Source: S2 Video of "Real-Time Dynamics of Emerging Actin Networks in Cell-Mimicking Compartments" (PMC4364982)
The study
The authors confine purified rabbit skeletal muscle actin filaments (no cells) in flat, flow-free microchambers 0.5 µm high and 5–30 µm wide. A narrow channel links each chamber to a reservoir, so added molecules enter and leave only by diffusion. They compare three kinds of added agent (Mg2+ ions, the polymer PEG and the protein filamin), with long or shortened filaments.

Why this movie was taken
It is the PEG case with long filaments (no gelsolin; average length about 57 µm). Actin is 3 µM, with about one Atto488-labelled actin per ten unlabelled; grey level reports actin fluorescence, brighter where there is more actin. PEG (M.W. 8000, 5% w/v), a crowding agent acting by depletion interactions, is introduced into the reservoir and diffuses in. Single view of one circular chamber, time-lapse epifluorescence, played at 333x real time. No clock is printed and the frame interval is not stated. Scale bar 2 µm; the chamber is roughly 20 µm across.

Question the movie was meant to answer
How does the arrangement of confined long actin filaments change over time, if at all, after PEG enters the chamber?

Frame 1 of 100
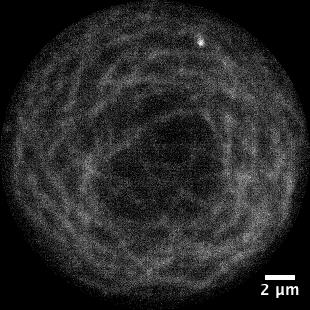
Purified actin filaments fill a chamber only 0.5 µm deep, so they lie nearly in a plane and can rearrange only by thermal bending, sliding and diffusion: there are no motors or crosslinkers here. Actin's persistence length is known to be roughly 10-17 µm, and these filaments average about 57 µm, far longer than the roughly 20 µm chamber. They have to bend to fit, and bending costs least along the widest curves available, which run around the wall.

The actin is in that state now. Faint, broad arcs follow the wall in loose, partly crossing rings, while the middle of the chamber is actin-poor. The signal between arcs is diffuse, and no sharp, bright cables stand out, so most filaments are probably still single or only loosely associated. Each arc may hold several fluctuating filaments blurred together. One compact bright spot near the wall is probably a small actin aggregate.

PEG entering by diffusion should test this arrangement. It does not bind filaments together; PEG coils gain free volume when filaments lie side by side, which pushes filaments into bundles. The question is whether that attraction can gather filaments already bent and entangled by confinement, and where the bundles would settle. This frame alone cannot show whether PEG has arrived.

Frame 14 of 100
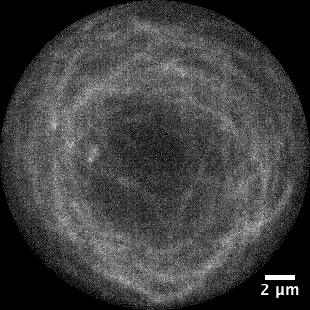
The actin filaments are still fluctuating as a loose, wall-following ring, and depletion bundling has not visibly begun. The arcs change position and crossings from one moment to the next, as thermal bending and sliding would produce. The whole band also drew away from the upper wall for several frames, until at frame 10 that sector held about a third of the signal of the opposite one, and it has now mostly filled back. So broad a shift could be slow drift of the ring, or a push from solute diffusing in from one side. The middle stays actin-poor, crossed by only a few faint filaments, which fits the bending cost of tight curves.

The bright aggregate jumps about 8 µm between typical frames and crosses the middle as well as the ring, so the filaments have not trapped it.

From about frame 8 the signal climbs roughly 1.6-fold, dark centre included. This is real added light rather than display scaling. In a companion movie of this chamber, the signal falls again when PEG is washed out, so the climb probably marks PEG starting to arrive, whether it brightens the dye or medium or more actin enters. With no sharp cables forming, PEG has probably not yet reached the level at which its attraction outweighs thermal motion and electrostatic repulsion. In bulk actin, bundles started to form at about 2% of a 6 kDa PEG (PMC2443286).

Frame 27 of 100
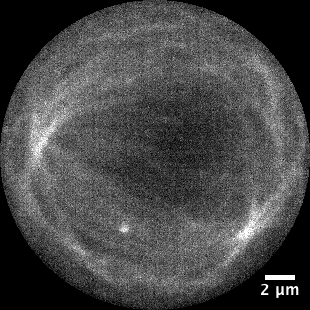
Depletion bundling has probably begun, because actin filaments are now gathering at fixed places instead of only fluctuating. Short, dense stretches appeared beside the left wall and at the lower right soon after the last note. They have since stayed near those positions and brightened relative to the neighbouring actin, so this is more than the passing crossings seen earlier.

At the left site, several arcs converge into one bright segment and splay apart again in a Y or X shape. This is what partial zippering would look like: PEG pulls filaments together where they already meet at a shallow angle, while their bending stiffness and entanglement hold the free arms apart. Chance overlap could brighten a crossing, but would be less likely to persist.

Elsewhere, the arcs remain broad and diffuse, and faint filaments still span the middle, so bundling is local. The aggregate, if it is the same spot throughout, crosses the centre as well as the ring, so it remains free and is not seeding either site.

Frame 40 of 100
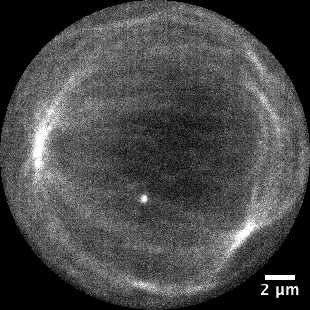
The actin filaments are zippering into bundles at the two sites that formed earlier, which strengthens the case for PEG-driven depletion bundling. At the left wall, the Y- or X-shaped junction has closed into one dense, gently curved rod. Its bright part has lengthened from roughly 2 to nearly 4 µm, with filaments still fanning from its ends. Once two filaments lie side by side, each further stretch of contact frees more volume for PEG, so a bundle probably grows most easily from its existing ends.

The lower-right bundle also persists, now as a nearly straight segment with little actin between it and the wall. Bundled filaments resist bending more than single ones, which may be why it cuts the corner.

Short arcs sharpen at the upper right and bottom, but they still shift and fade, so these contacts are probably looser. Faint filaments still cross the middle, so much of the actin remains unbundled. The aggregate still roams freely.

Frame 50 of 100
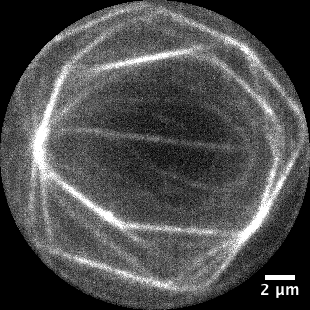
The actin has crossed into widespread bundling: within about three frames (44-46), the blurred arcs condensed into sharp bundles linked in a nested, polygon-like network. The two early bundles persist as its brightest junctions. The abrupt onset fits PEG passing a threshold at which depletion attraction outweighs electrostatic repulsion and thermal motion, though the PEG level itself is not visible.

Bundles run nearly straight for several micrometres, then turn at corners where they fork into thinner arms. Zippering probably draws in slack and straightens the spans, while added filaments stiffen them. The wall and entangled long filaments still force the loop to turn, so bending is concentrated at the forks. Most of this layout appeared early; since then its sides have mainly sharpened and brightened.

The aggregate lost its freedom before the sharp bundles formed. From frame 40 to 45 it moved only about 0.4-1.4 µm per frame, against a typical 8 µm or more before, with only faint filaments near it; it was probably already held loosely by a filament or a chamber surface. At frame 46 it lodged on the new lower-left bundle, about 1 µm short of its corner, and stays there, probably held by the same depletion attraction. A thin strand across the middle fades and returns, so some actin remains mobile.

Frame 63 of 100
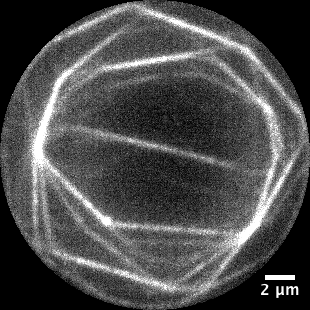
The actin network is now consolidating rather than reorganising. The nested polygon keeps its layout, while its sides straighten and sharpen, most clearly the outer upper-right span. Filaments already held in several bundles probably cannot leave one without peeling apart long contacts, so depletion attraction plus entanglement locks in the early pattern.

The forks make local adjustments, mostly before frame 56. The upper-left fork and the lower-left corner each slip almost 1 µm back toward the left junction and then hold, so the bundles they share there get shorter. Some contact has been unzipped, probably because tauter spans and a gentler bend repay the lost depletion energy. The lower-left corner now meets the lodged aggregate, which itself moved only about 0.3 µm. It is probably not what holds the bend: in a companion movie of this network, the corner stays put after the aggregate leaves.

The main gain is in the middle. The strand that came and went now persists, brightens and swings about 1 µm at its right end, while its left end stays near the left junction. It has probably recruited loose filaments: the faint loop below it has gone and the surrounding centre looks emptier. A straight crossing costs little bending, although filaments this long must turn into the ring at its ends. A faint arc still wanders beneath the inner top bundle, so some actin remains uncaptured.

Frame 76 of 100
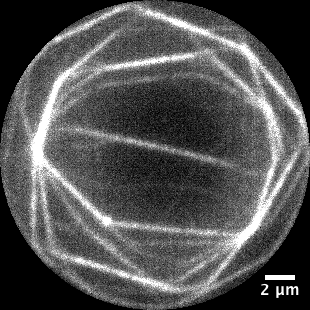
The actin framework is now nearly fixed, and the remaining change is loose actin being tied into it. The main bundles, their corners, the lodged aggregate and the central strand all hold position, as expected if long shared contacts and entanglement make rearrangement slow.

The clearest addition is at the upper right, between the outer bundle's corner and the inner right bundle. Only a blurred, intermittent streak spanned this gap at first. Around frames 67-70 it narrows into a sharp strand, its contrast rising from about a tenth to more than a quarter of its brightness, and it then persists. Because filaments already bridged the gap, condensation of loose ones is the likelier source, though a few could also have peeled from one bundle and zippered onto the other.

The faint arc beneath the inner top bundle, which I described as wandering, now keeps its course and joins the left and right bundles, so it is probably captured at both ends. It has not merged with its brighter neighbour: anchored ends and the bending needed probably keep them apart despite depletion attraction. Diffuse signal near the wall suggests some actin remains unbundled.

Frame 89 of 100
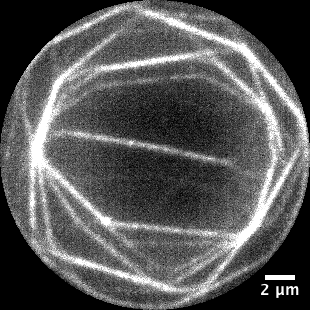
The actin network has nearly stopped rearranging, and what motion remains is in its thinnest members. The main bundles, their corners and the lodged aggregate hold position, so the nested polygon is probably kinetically trapped. Merging its sides into one ring would gain more depletion contact, but would first require long bundles to peel apart, bend or slide past one another.

The thin strand running from the left junction toward the bottom bundle becomes narrower and better defined. It has probably captured a few more filaments or become tauter, so thermal fluctuations blur it less. A short spur beside the aggregate also stands out more, but it varies between moments and may still be loose.

The central strand shifts by only a fraction of a micrometre and bows slightly. Its right end still fades before the right bundle, probably because its filaments splay there to turn into the ring. Diffuse signal persists around the bundles, so some actin probably remains unbundled.

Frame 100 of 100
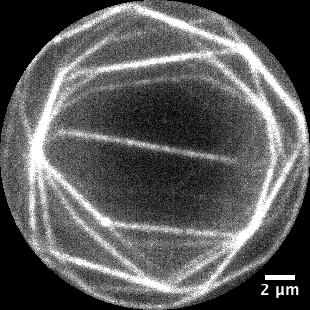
The actin network keeps its overall layout, but some forks are still zippering. At the upper left, the fork barely moves until about frame 96, then shifts about 0.5 µm away from the left junction over the next few frames, lengthening the shared bundle. This partly reverses its earlier slip toward that junction, so the fork can still move both ways. Each added stretch of side-by-side contact probably gains depletion energy at the cost of a sharper bend. At the same time the short link from the fork to the inner top bundle becomes brighter and straighter, while the thinner outer arm dims slightly but persists. A few filaments may have passed from one arm to the other.

At the upper right, the inner top bundle, which had ended in a blurred splay, gains a sharper link to the outer bundle's corner late in the interval. Loose filament ends probably settled there. The strand from the left junction to the bottom bundle also straightens.

Confined long filaments therefore went from fluctuating arcs to a connected polygon of bundles. It has not merged into one ring by the end, probably because long contacts and entanglement allow only local, slow rearrangement.

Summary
Long actin filaments confined in a flat chamber balance bending stiffness and entanglement against the depletion attraction expected from PEG. With no motors, they rearrange only by thermal motion and by that attraction. Times are frame numbers, since the frame interval is not stated.

In frames 1–14, filaments fluctuated as loose, wall-following arcs around an actin-poor middle; from about frame 8 the signal rose everywhere, probably as PEG began to arrive. By frame 27, dense stretches persisted at the left wall and lower right. By frame 40, the left junction had zippered into a longer rod.

In frames 44–46 bundling became widespread: nearly straight bundles met at corners and forks in a nested polygon. An aggregate that had slowed sharply from frame 40 lodged on one of them. By frame 63 two forks had slipped back almost 1 µm and a central strand had become stable; by frame 76 thinner strands had been tied in. To frame 100, forks still shifted by under a micrometre, but the layout held. Probably, long contacts and entanglement trap the network kinetically before its bundles can merge into one ring.

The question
The arrangement changes strongly. Fluctuating, wall-following arcs (frames 1 and 14) become locally bundled (27 and 40), then a connected polygon of bundles (46–50) that sharpens and gains strands without changing its basic layout (63–100). The filaments do not collapse into a single ring or clump by the end.

The movie answers the descriptive question clearly for this chamber. Alone it answers the causal one only partly: PEG is not visible and its arrival is not marked. The companion PEG-washout movie, which shows the same network, strengthens the case: the bundles dissolve back into loose, fluctuating actin. In the companion PEG movie with short filaments, a compact cluster forms instead, so filament length probably matters for making a network. The delayed, fairly abrupt onset fits a threshold in PEG concentration but does not prove one.

Display scaling is constant, so the early 1.7-fold rise in signal (frames 8–20) is real, and it reverses on washout. Dye brightness, medium fluorescence and actin entry cannot be separated. Between frames 63 and 100 the ring and the actin near the wall brighten further while the centre does not dim, so bundled actin need not all come from the middle. The brightest bundles are clipped late on, so their growth cannot be measured.

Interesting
1. The two earliest dense sites (frame 27) remain among the brightest junctions at frame 100, and in the washout movie they are among the last to dissolve. Early contacts may set the final architecture, or these places may be special, for example a sticky or irregular wall. Persistence is clear, cause open. Test: wash PEG in again, and ask whether the same sites return or new ones form.

2. Bright bundles run straight and turn at corners, while a thin strand along the lower-right wall stays curved (frames 76 and 100). Thicker bundles may be stiffer, concentrating bending, filament ends or breaks at corners. Yet in the companion filamin movie even the brightest bundles stay curved, so how filaments are held together may matter too. The shape difference is clear, the cause uncertain. Test: relate curvature to calibrated bundle intensity for each agent, and trace sparsely labelled single filaments through corners.

3. The aggregate's typical step falls from about 8 µm or more per frame to under 1 µm at frames 40–45, just before bundles sharpen, and it lodges at frame 46. In the washout movie it escapes and roams again while the bundles are still intact, and the corner it left does not move. Its capture is therefore reversible, and it is unlikely to pin the bend. It may be a more sensitive probe of attraction than the bundles, though one particle is weak evidence. Test: add inert beads of several sizes and record when each sticks and escapes as PEG rises and falls.

